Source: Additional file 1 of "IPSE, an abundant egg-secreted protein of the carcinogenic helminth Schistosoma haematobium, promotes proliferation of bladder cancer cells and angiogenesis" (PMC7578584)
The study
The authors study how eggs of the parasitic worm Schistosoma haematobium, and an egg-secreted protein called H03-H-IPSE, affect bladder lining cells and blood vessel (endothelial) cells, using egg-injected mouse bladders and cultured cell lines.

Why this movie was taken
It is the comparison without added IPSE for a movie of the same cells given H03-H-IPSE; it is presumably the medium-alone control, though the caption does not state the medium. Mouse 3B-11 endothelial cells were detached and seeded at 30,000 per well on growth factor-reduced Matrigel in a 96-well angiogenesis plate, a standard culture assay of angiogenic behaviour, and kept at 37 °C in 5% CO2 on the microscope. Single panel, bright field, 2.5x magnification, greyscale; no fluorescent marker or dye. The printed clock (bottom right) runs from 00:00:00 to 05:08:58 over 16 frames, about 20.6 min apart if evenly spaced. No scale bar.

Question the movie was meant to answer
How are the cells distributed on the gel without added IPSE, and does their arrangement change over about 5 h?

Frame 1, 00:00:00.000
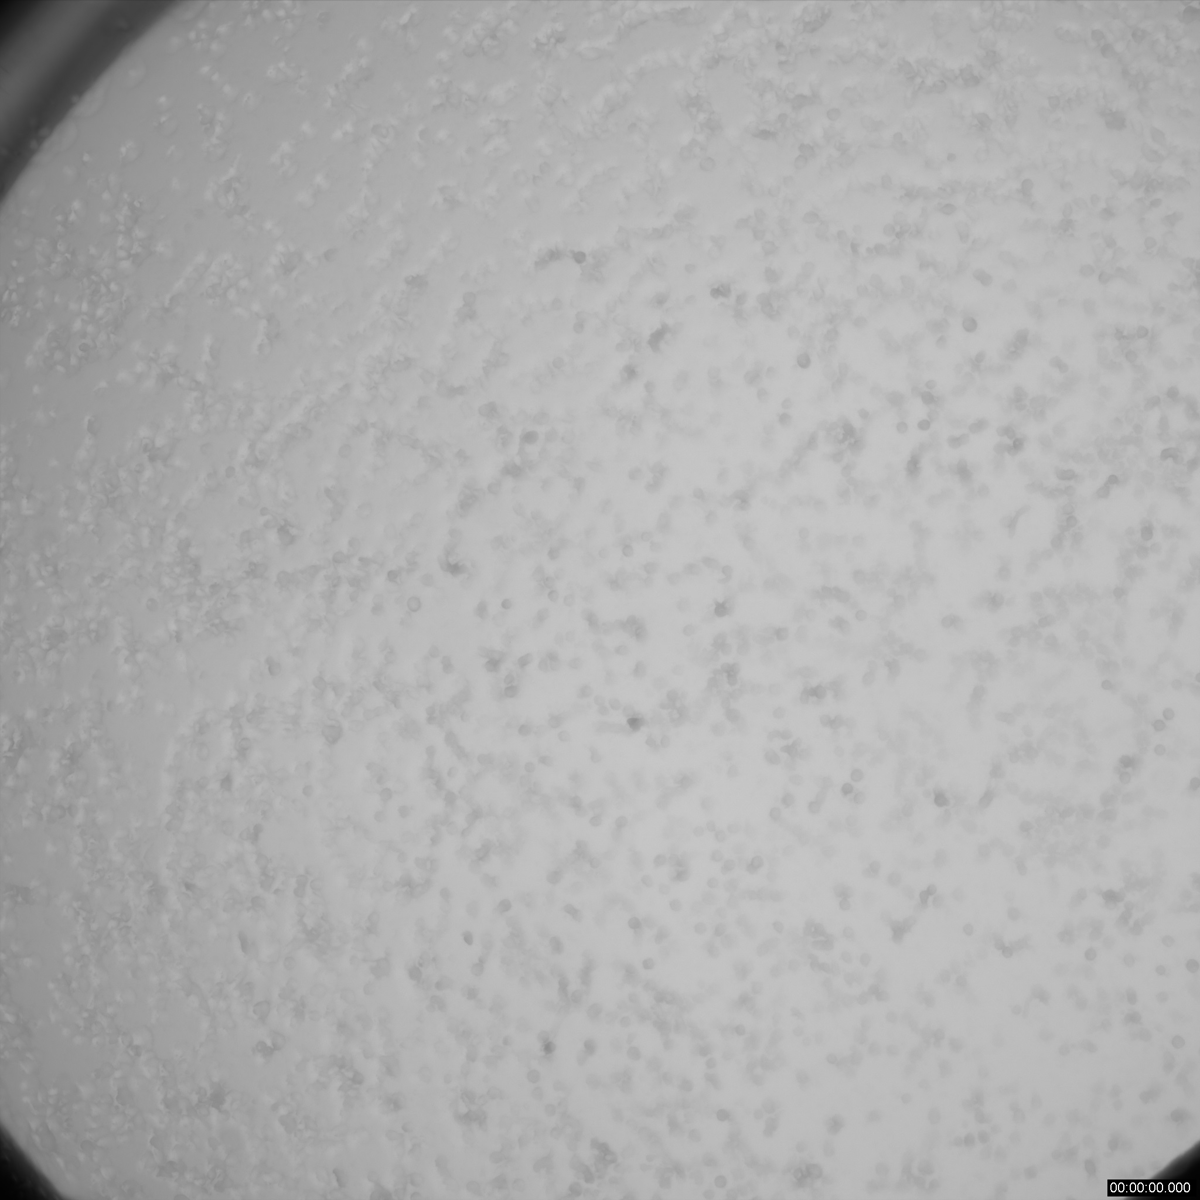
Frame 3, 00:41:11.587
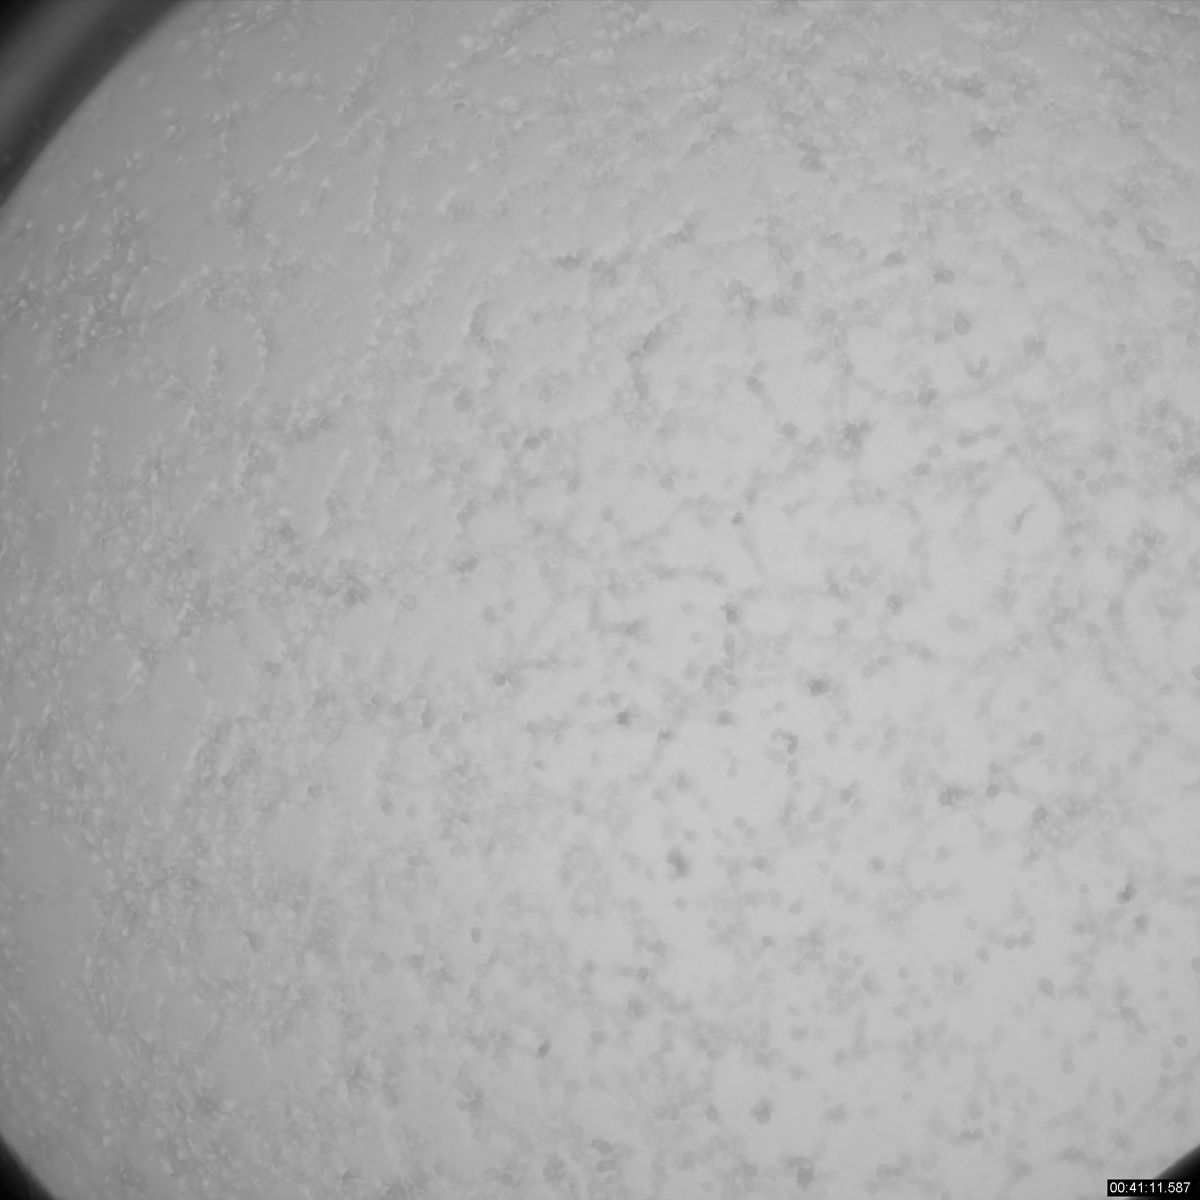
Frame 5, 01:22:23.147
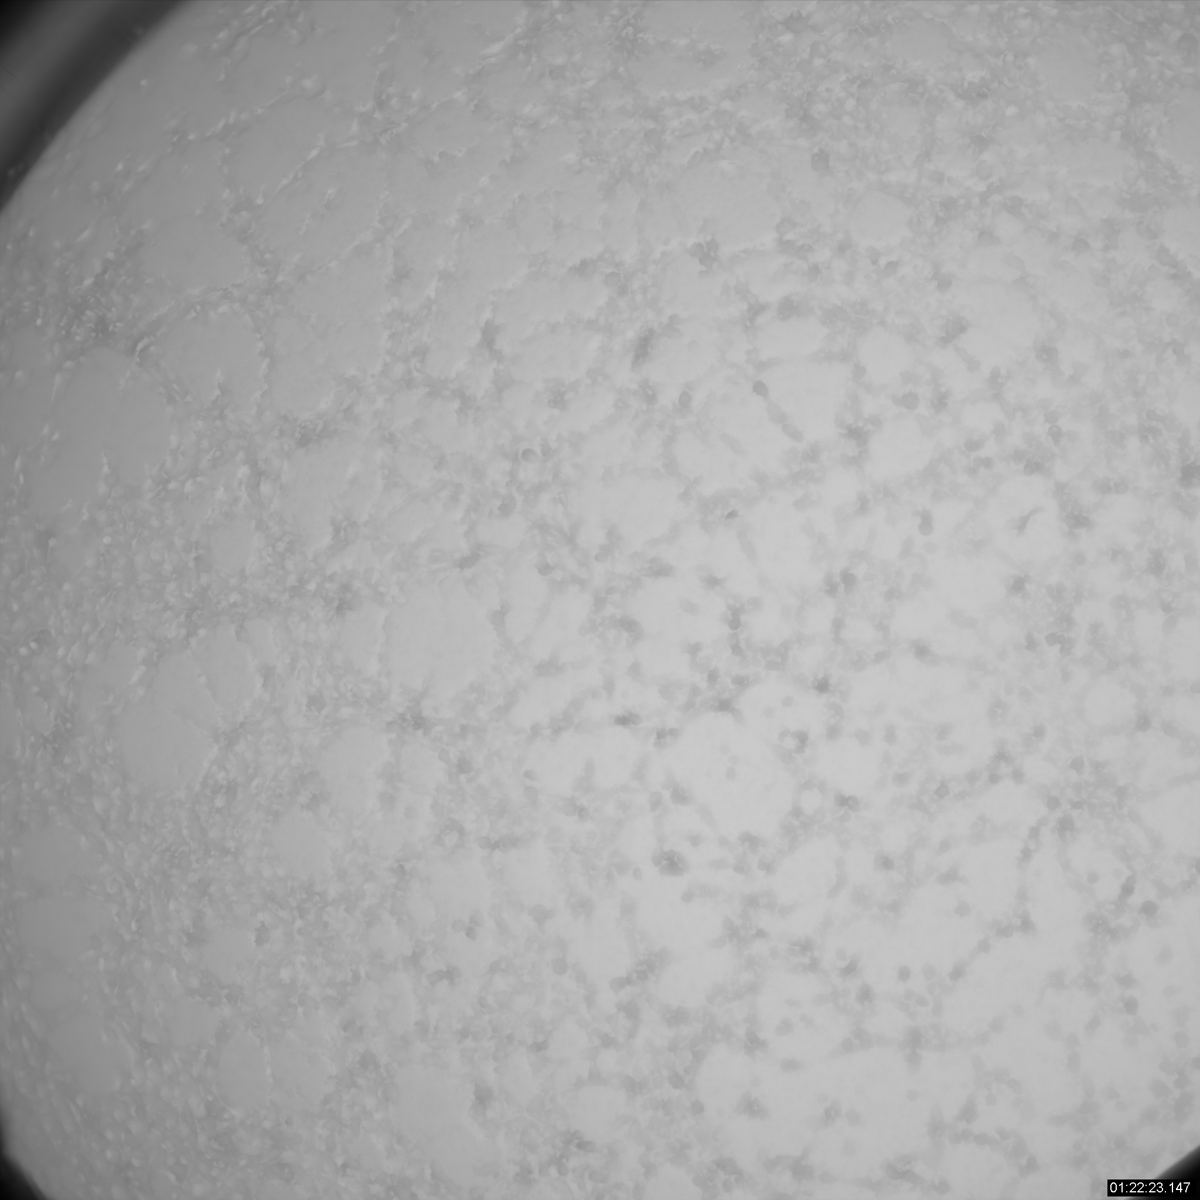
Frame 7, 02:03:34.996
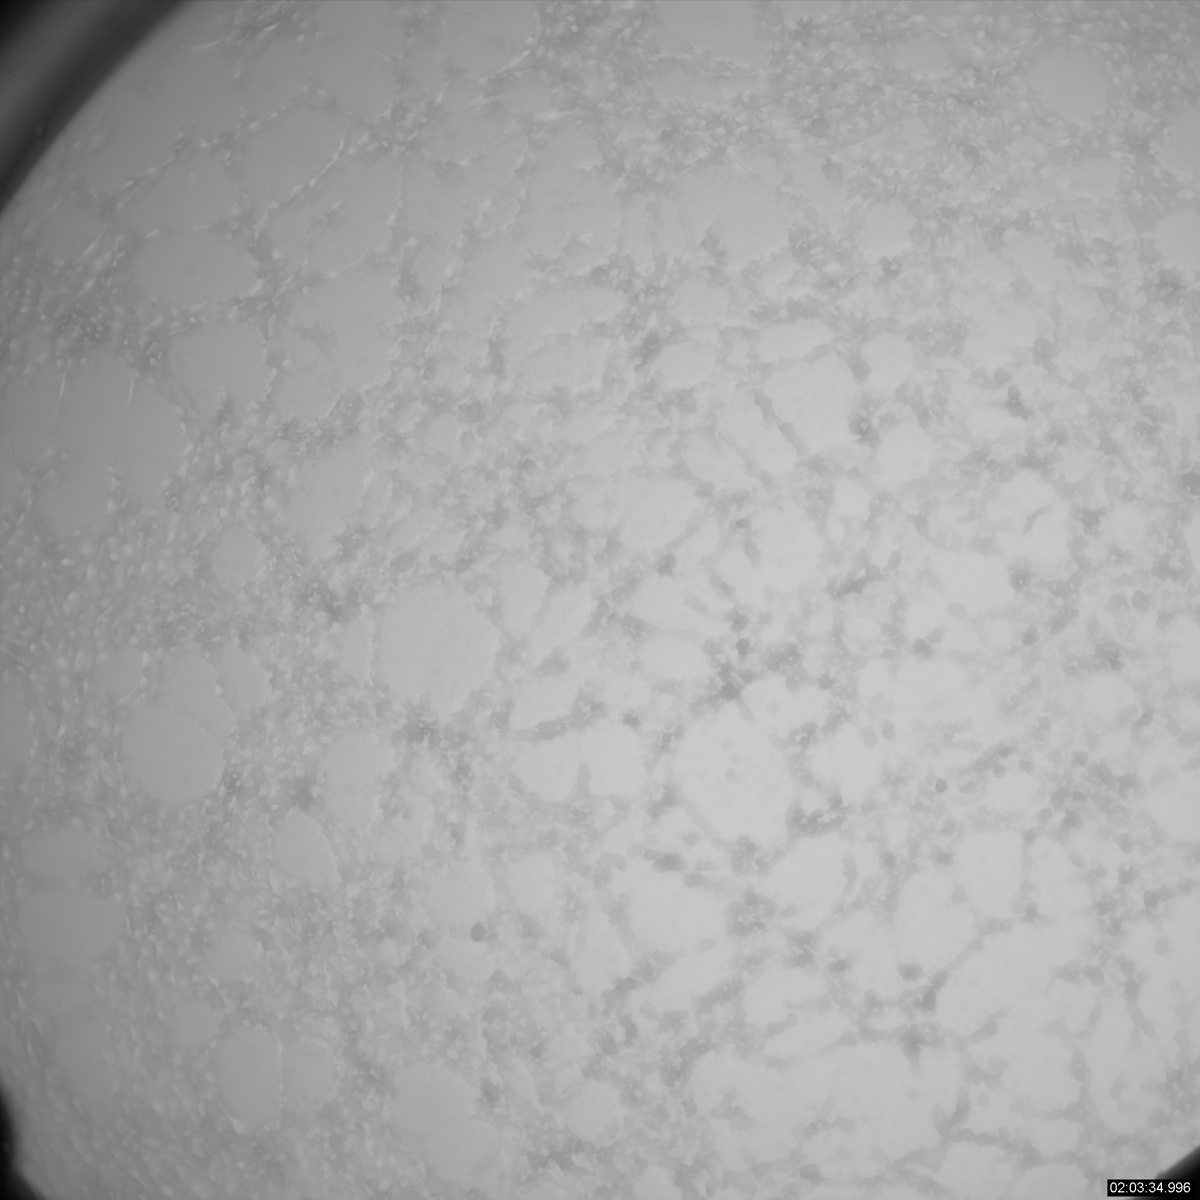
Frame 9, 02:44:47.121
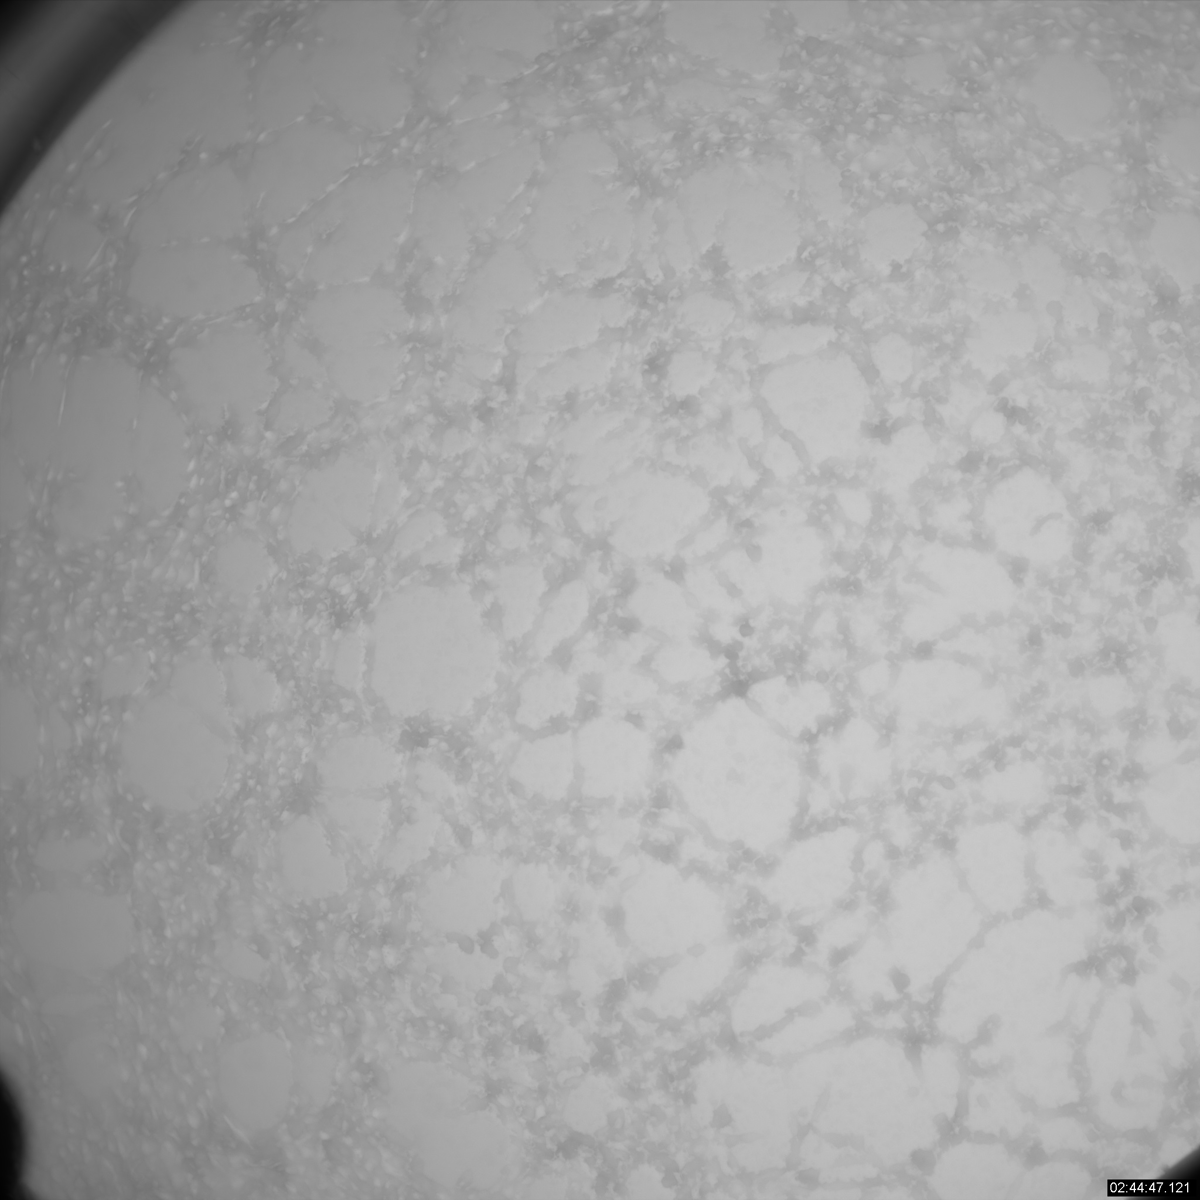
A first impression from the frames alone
The whole outer layer, probably with the gel surface, moves inward while the local mesh forms. Seen: the outer layer shifts toward the middle as a sheet throughout, unevenly by sector (my notes put it at about four cell diameters on average and eight in the fastest sector). It slows late, while the wall stays fixed. Faint texture on many gap floors tends to move with nearby cells. Inference: cell traction adds up to well-scale gel contraction, superimposed on local cord formation. A standard tube-formation readout (mesh count, cord length) would mix the two, and the uneven sector speed suggests a local difference in gel anchorage, thickness or cell density. Known: cells and matrix move together in some Matrigel assays, so the novelty is the scale and asymmetry, not the principle.

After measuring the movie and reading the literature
One side of cell sheet slides toward middle
While blood-vessel cells arrange themselves into a mesh on a soft gel, the cells on the upper and left side of this one well slide towards the middle by several cell widths, and later marks in the bare gel move the same way as nearby cells, whereas the lower and right side hardly joins in.

Endothelial cells seeded on Matrigel pull themselves into a mesh within hours. The first reader thought the whole outer layer also moved inward with the gel. The controls needed to settle the cause (beads, a cell-free gel, a myosin inhibitor) do not exist here, and the 'whole layer' claim does not survive counting.

Of 47 outer tracks, 30 moved inward by more than 15 px, 4 moved outward, and 13 did neither. Left, upper left and top were inward in 21 of 21; upper right in 4 of 7; the lower and right sectors in only 5 of 19. Upper-left displacement had a median of 67-69 px. Along the diagonal it falls from about 80 px to about -15 px: compression driven mostly from one side. Upper-left speed holds for about three hours, then falls to a third.

The wall's visible edges shift by 5-27 px, in opposite directions in different corners. Drift or zoom cannot produce the gradient, but about 10 px stays uncertain. A dark object at lower left arrives too late to start the flow.

Bare gap floors carry trackable marks. In all 12 of 12 blocks where cells were moving, the floor moved in the same direction, at a median 0.77 of cell motion (block r 0.87-0.89). These measurements begin at interval 7 and are mostly late, so co-movement during the fast phase is untested, and some cell sliding is likely. In the IPSE well 10 of 13 moving blocks agreed, but only 18 of 47 outer tracks were inward and 13 were outward. The floor coupling repeats; the broad inward flow does not.

Traction on a soft, creeping gel is my best explanation. Passive slumping of an uneven gel remains a serious rival: flow starts at once, and displacement is not greater where the initial cell texture is greater (rho -0.29, a crude proxy). Differences in gel anchorage are untested.

The source paper scores the assay by mesh, segment and junction measures and does not discuss gel movement in the passages read. Figures 2-5 show other experiments. PMC6834294 already reports co-movement of cells and local matrix during Matrigel patterning and attributes it to contractility; PMC6327038 shows beads recruited with endothelial cells on Matrigel. What remains is a one-sided, field-scale example in one well: a caution for reading fixed-field mesh counts, not evidence that the paper's result is affected.

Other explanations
1) Passive gel slumping, settling or meniscus/thermal relaxation carrying cells along. For: one-sided, starts at once, slows late, and would also move floors with cells; not higher where initial cell texture is higher. Against: opposing motion at the far side and slower motion right beside the upper-left wall fit contraction, but do not exclude slumping. About 30%. 2) Stage drift or magnification change. For: edges move by 5-27 px and focus softens. Against: opposite signs, and regions of the same frame differ by about 95 px. Below 5% as main cause; a contributor of about 10 px. 3) Object at lower left pushing the gel. Against: appears after flow starts, in a slow sector. About 3%. 4) Cells crawling over a still gel. Against: floors aligned in 12 of 12 moving blocks. For: median floor motion is 0.77 (control) and 0.56 (IPSE) of cell motion, so some sliding is likely; early phase untested. About 7% for the bulk motion. 5) Floor texture being blurred cell edges, not gel. Against: an inclusion deep in the central gap is followed for 10 intervals at correlation 0.88-0.97.

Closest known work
Nearest: PMC6834294 (opened), Matrigel patterning reflects multicellular contractility. Same: assay type, hours time scale, cell-free holes growing with 'co-movement of cells and the local ECM', tracked with features in the gel (Fig 1C, carcinoma cells; endothelial cells in Fig 1A), attributed to contractility and creep. Differs: described around holes; no wall, sector or whole-field flow in the passages read. PMC6327038 (opened), Cell force-mediated matrix reorganization: beads in Matrigel are recruited with endothelial cells during network formation, deformation is permanent, crosslinking reduces it, and gel thickness alters network form. Differs: no field-scale one-sided flow in the passages read. PMC4133044 (abstract only, not opened): mechanical cell-matrix feedback model. LEFT AS NEW: only the field-scale, one-sided flow in one small well, and its mismatch with the second well.

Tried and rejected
Circle fit to the well wall failed (rms 74-102 px), so the field middle stood in for the well centre; inward counts were repeated with two other centres and barely changed. First gap mask left only 1 window. Early floor-cell correlations used a partly circular cell estimate and were replaced by cell-only windows. Linear strain fit explained only 45% (main) and 31% (IPSE) of displacement, with a meaningless sink position, so no convergence point is claimed. Initial cell texture did not explain where the flow is fast (rho -0.29). A check returned no output and was replaced by a check. No micrometres (no scale bar) and no claim of an IPSE effect (one well each).

